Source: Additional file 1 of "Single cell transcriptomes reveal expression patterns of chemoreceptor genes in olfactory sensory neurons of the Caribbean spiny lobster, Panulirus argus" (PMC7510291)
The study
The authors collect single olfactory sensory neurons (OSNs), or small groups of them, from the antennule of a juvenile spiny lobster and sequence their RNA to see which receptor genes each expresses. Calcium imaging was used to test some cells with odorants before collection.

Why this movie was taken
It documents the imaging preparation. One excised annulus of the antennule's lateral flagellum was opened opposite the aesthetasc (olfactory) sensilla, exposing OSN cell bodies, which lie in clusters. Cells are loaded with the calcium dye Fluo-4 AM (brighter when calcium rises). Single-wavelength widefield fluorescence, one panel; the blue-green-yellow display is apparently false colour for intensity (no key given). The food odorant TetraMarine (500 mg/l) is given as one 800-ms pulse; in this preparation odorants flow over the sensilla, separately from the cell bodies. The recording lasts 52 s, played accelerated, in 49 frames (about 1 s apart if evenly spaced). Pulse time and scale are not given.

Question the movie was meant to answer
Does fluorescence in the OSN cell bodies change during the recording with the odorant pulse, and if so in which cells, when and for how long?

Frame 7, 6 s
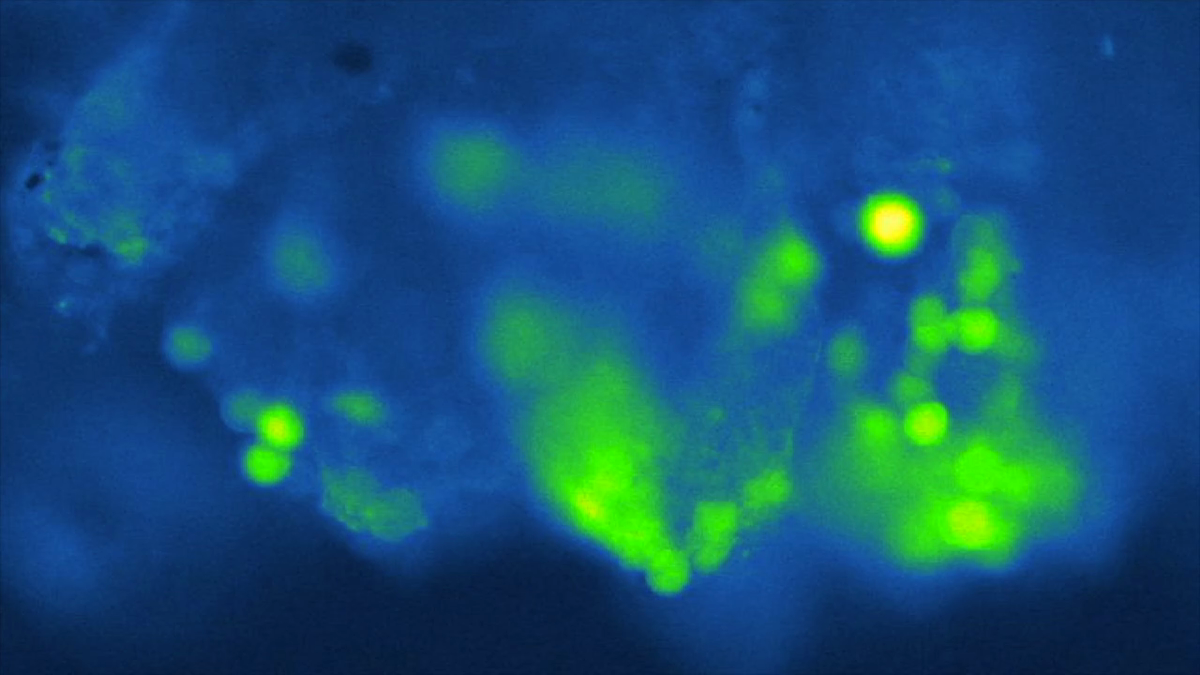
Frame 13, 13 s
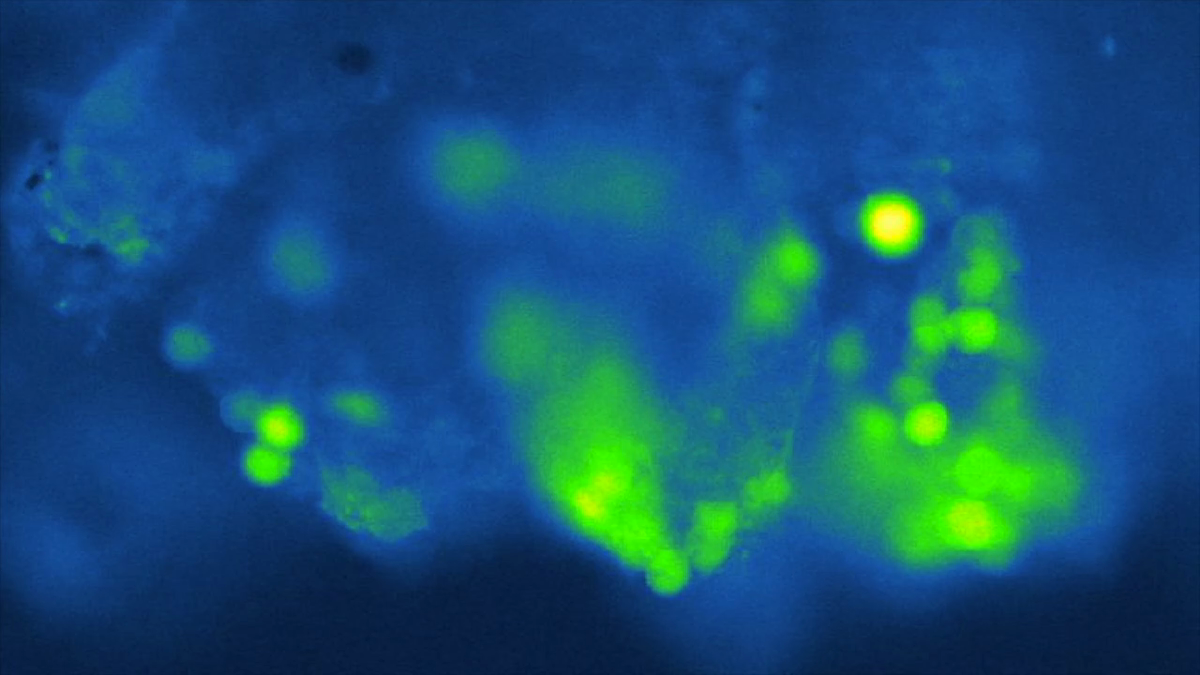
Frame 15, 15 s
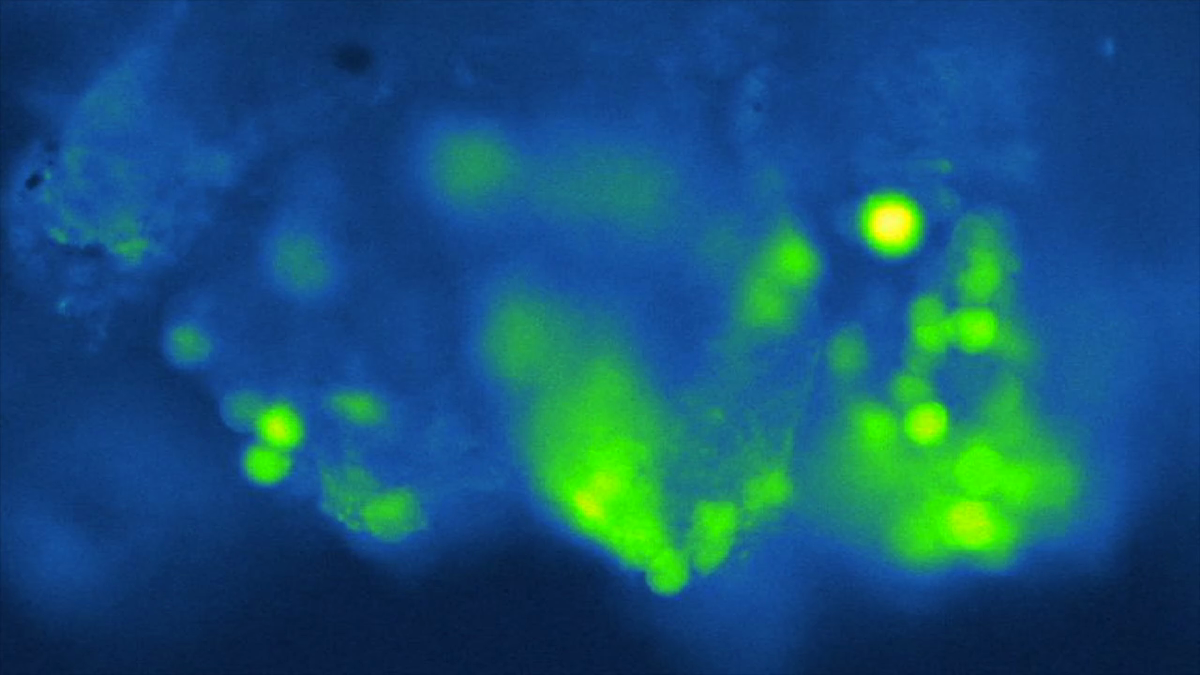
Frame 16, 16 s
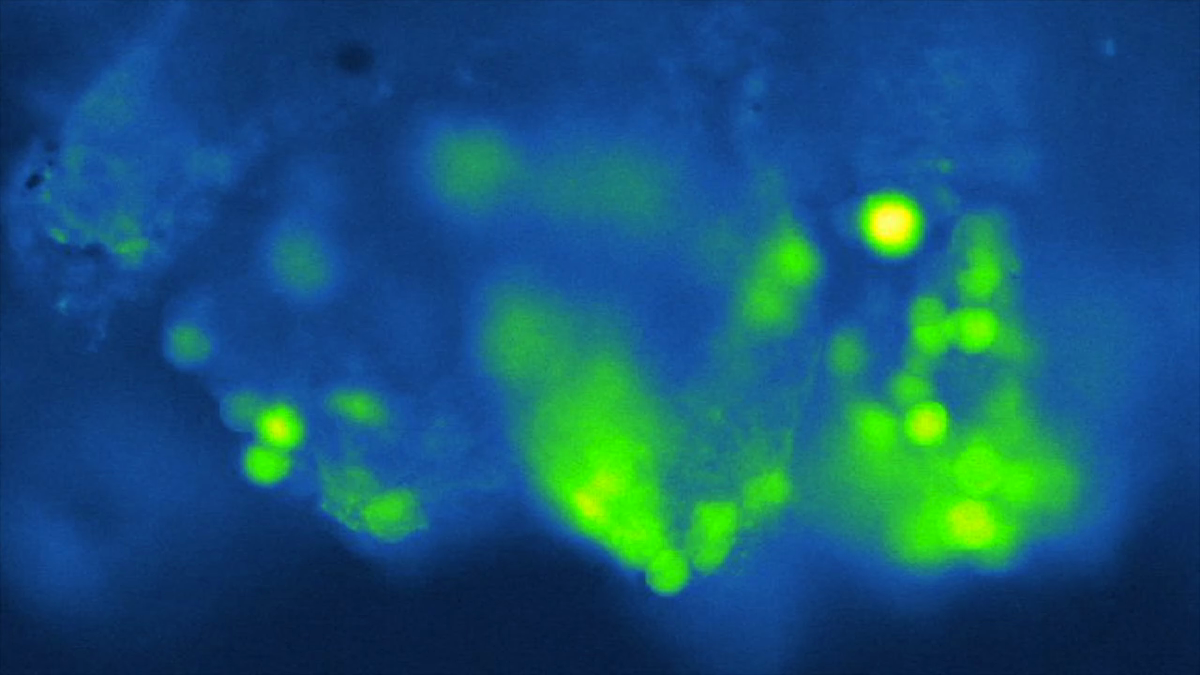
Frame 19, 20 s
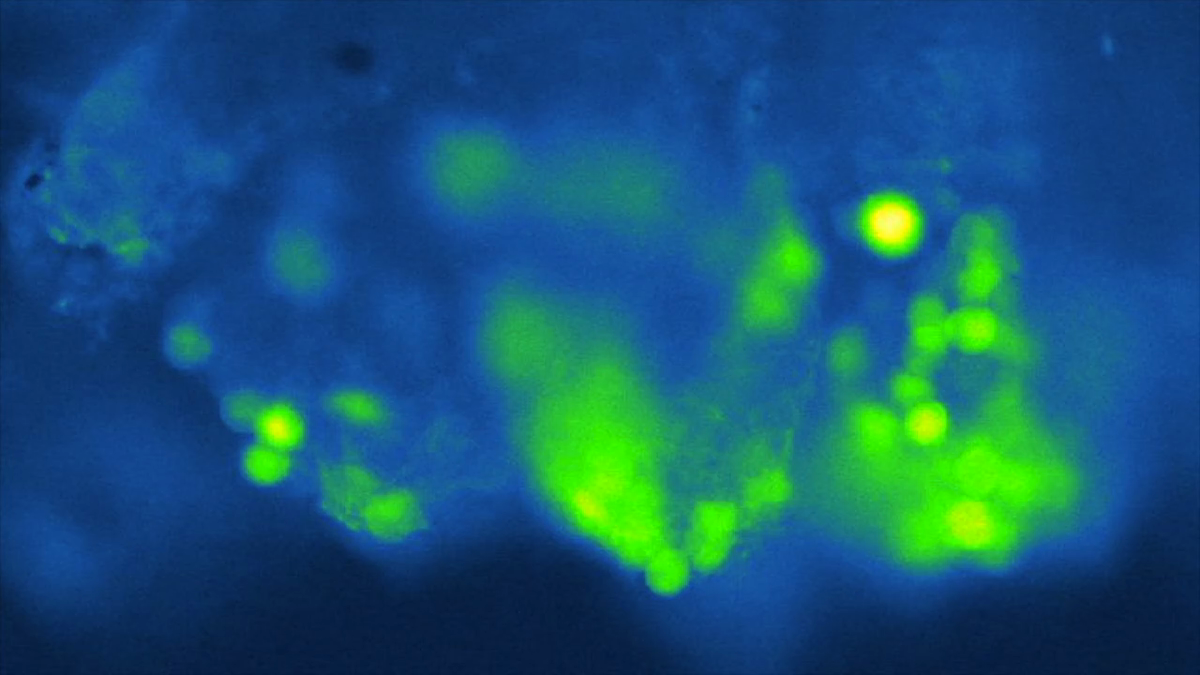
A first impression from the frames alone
A slow calcium transient builds before the response and collapses while surrounding cells brighten. Seen: two small spots rise over about seven seconds, stop climbing near 13 s, fade from the onset of the shared rise and are back near their starting level by 32 s, while the tissue around them brightens. Known: a minority of lobster OSNs are inhibited by odorants (PMC3325939). Inference: the turn to decline close to the population onset could mean odorant inhibition, or interaction between OSNs in the same cluster, rather than a spontaneous event that simply ended. The two spots moving together could be one cell with two visible compartments or a coupled pair. Surrounding glow would hide a deeper fall.

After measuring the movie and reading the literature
One neuron's rise stops near odor arrival
In a lobster smell organ, one cell-sized spot of 108 sites measured slowly brightened for about ten seconds, turned within about one frame of when most others began responding to food odor, and faded to its starting level, but one recording cannot show whether the odor stopped it.

The tests that would settle the cause cannot be run: there is one movie, one pulse, no pulse marker and no odor-free control. What follows concerns one event.

The observation is real. In the central cluster a cell-sized spot brightens almost linearly for about 10 s before any shared response, turns, and fades close to its starting level by about 30 s. Of 108 sites measured, 73 rose at odor onset, 34 were flat, and only this one fell. Sub-pixel drift, an unsaturated red channel and noise of about 3 units against a rise near 57 rule out the obvious artefacts.

The first reading needs corrections. The rise starts by frame 3-5, so it lasts about 10 s rather than 7 s. The two spots may well be one cell: the changing area is 42 x 27 px and in-focus somata are 40-41 px. Against this, the lobes turn at frames 12.9 and 14.2, about two standard errors apart, so two overlapping cells remain possible. A hidden deeper fall is not seen: equally bright pixels in the cluster end 12.8 and then 9.8 units up, the spot 15.6 and 11.0.

Timing is the crucial issue. The turn fits frame 13.1, with 12.7-13.1 across analysis choices, and the population onset frame 13.5. The difference, 0.45 frame with a range of about -0.4 to 1.2, cannot say which came first.

Why did it turn? Spontaneous calcium oscillations are established in these neurons, the source lists spontaneously bursting cells, and one other site had a transient that ended before the odor, although a faster one. A spontaneous event ending by chance is the simplest account, though such timing has odds of only about 3 in 46 by my post hoc estimate. Direct inhibition or reset is the main rival: about 4% of lobster ORNs are inhibited by complex odor, and bursting cells can be reset. Against it, there is no undershoot, and two of two other risers detected in the site count rose further at onset. Inhibition by neighbours, known in flies, is weakest, because lobster ORNs appear independent.

The source paper's text and figure on this experiment show no traces and no mention of this cell. Spontaneous oscillation and inhibition are both published in the nearest paper, PMC3325939. What is left is a single coincidence, not found in my searches. Repeat pulses at several phases of the ramp would decide it.

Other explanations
1. Direct odorant inhibition or reset of this OSN: about 30%. For: close timing; the only decliner of 108 sites; about 4% of ORNs are inhibited by complex odor, with falling calcium as the inhibitory signature; bursting ORNs are described as reset by odor. Against: no fall below baseline, best estimate of the turn 0.45 frame before population onset though compatible with zero; odor is reported to elicit bursts; the two separate pre-onset risers, (949,276) and (929,423), rose further at onset.
2. Suppression by neighbouring OSNs: about 5%. For: shown in Drosophila sensilla. Against: 1298 lobster ORN pairs showed few, if any, correlated changes, and no peripheral synapses are known; the turn does not follow the neighbours' rise. Caveat: that test used spontaneous activity and leaves subthreshold crosstalk open.
3. Display, focus, movement or glow artefact: about 3%. Against: sub-pixel drift, no saturation, same turn in the raw red channel, opposite sign to surroundings.
4. Two cells rather than one (side question, open). For: lobe turns differ by about 2 sigma. Against: footprint and spacing fit one soma.

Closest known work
Nearest: PMC3325939 (passages opened). Same: P. argus ORN clusters, Fluo-4, complex food odor; spontaneous calcium oscillations 0.015-0.9 Hz; about 4% of cells inhibited; independence in 1298 pairs. Left as new: only that one slow pre-odor ramp turns near odor arrival and returns to baseline; the passages read show averaged inhibitory responses of tonic cells.
PMC12991211 (passages opened): juvenile P. argus, 800-ms TetraMarine, oscillating ORNs; no truncated event in those passages.
PMC7224200 (passages opened): model paper; describes bursting ORNs as reset by odor depending on phase; no such recording.
PMC3615998 (passages opened): same imaging, tuning to single odorants; discusses inhibitory signalling; no comparable event.
PMC6451019 (passages opened): ephaptic inhibition in fly sensilla, where activating one ORN suppresses its neighbour's ongoing activity; other animal, electrical recording.
Cited there but not opened: Bobkov and Ache 2007; Ukhanov et al. 2011.

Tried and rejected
- Undershoot: ring subtraction gave an apparent end 4-7 units below start, but the ring sits on another part of the colour scale; level-matched pixels show none.
- Decline clearly before odor: not shown; the range includes zero, though the small disc leans earlier.
- Odor suppressing pre-onset risers as a class: rejected. Apart from this event's own two sites, 2 of 2 detected risers rose further; a third weak riser found earlier, (996,288), also did.
- Drift, saturation, repeated frames as causes.
- Using (392,508) to date the pulse: it jumps at frame 14 but also fires spontaneously at frame 3.
- Literature searches for an odorant-truncated calcium event in crustacean ORNs: no match.

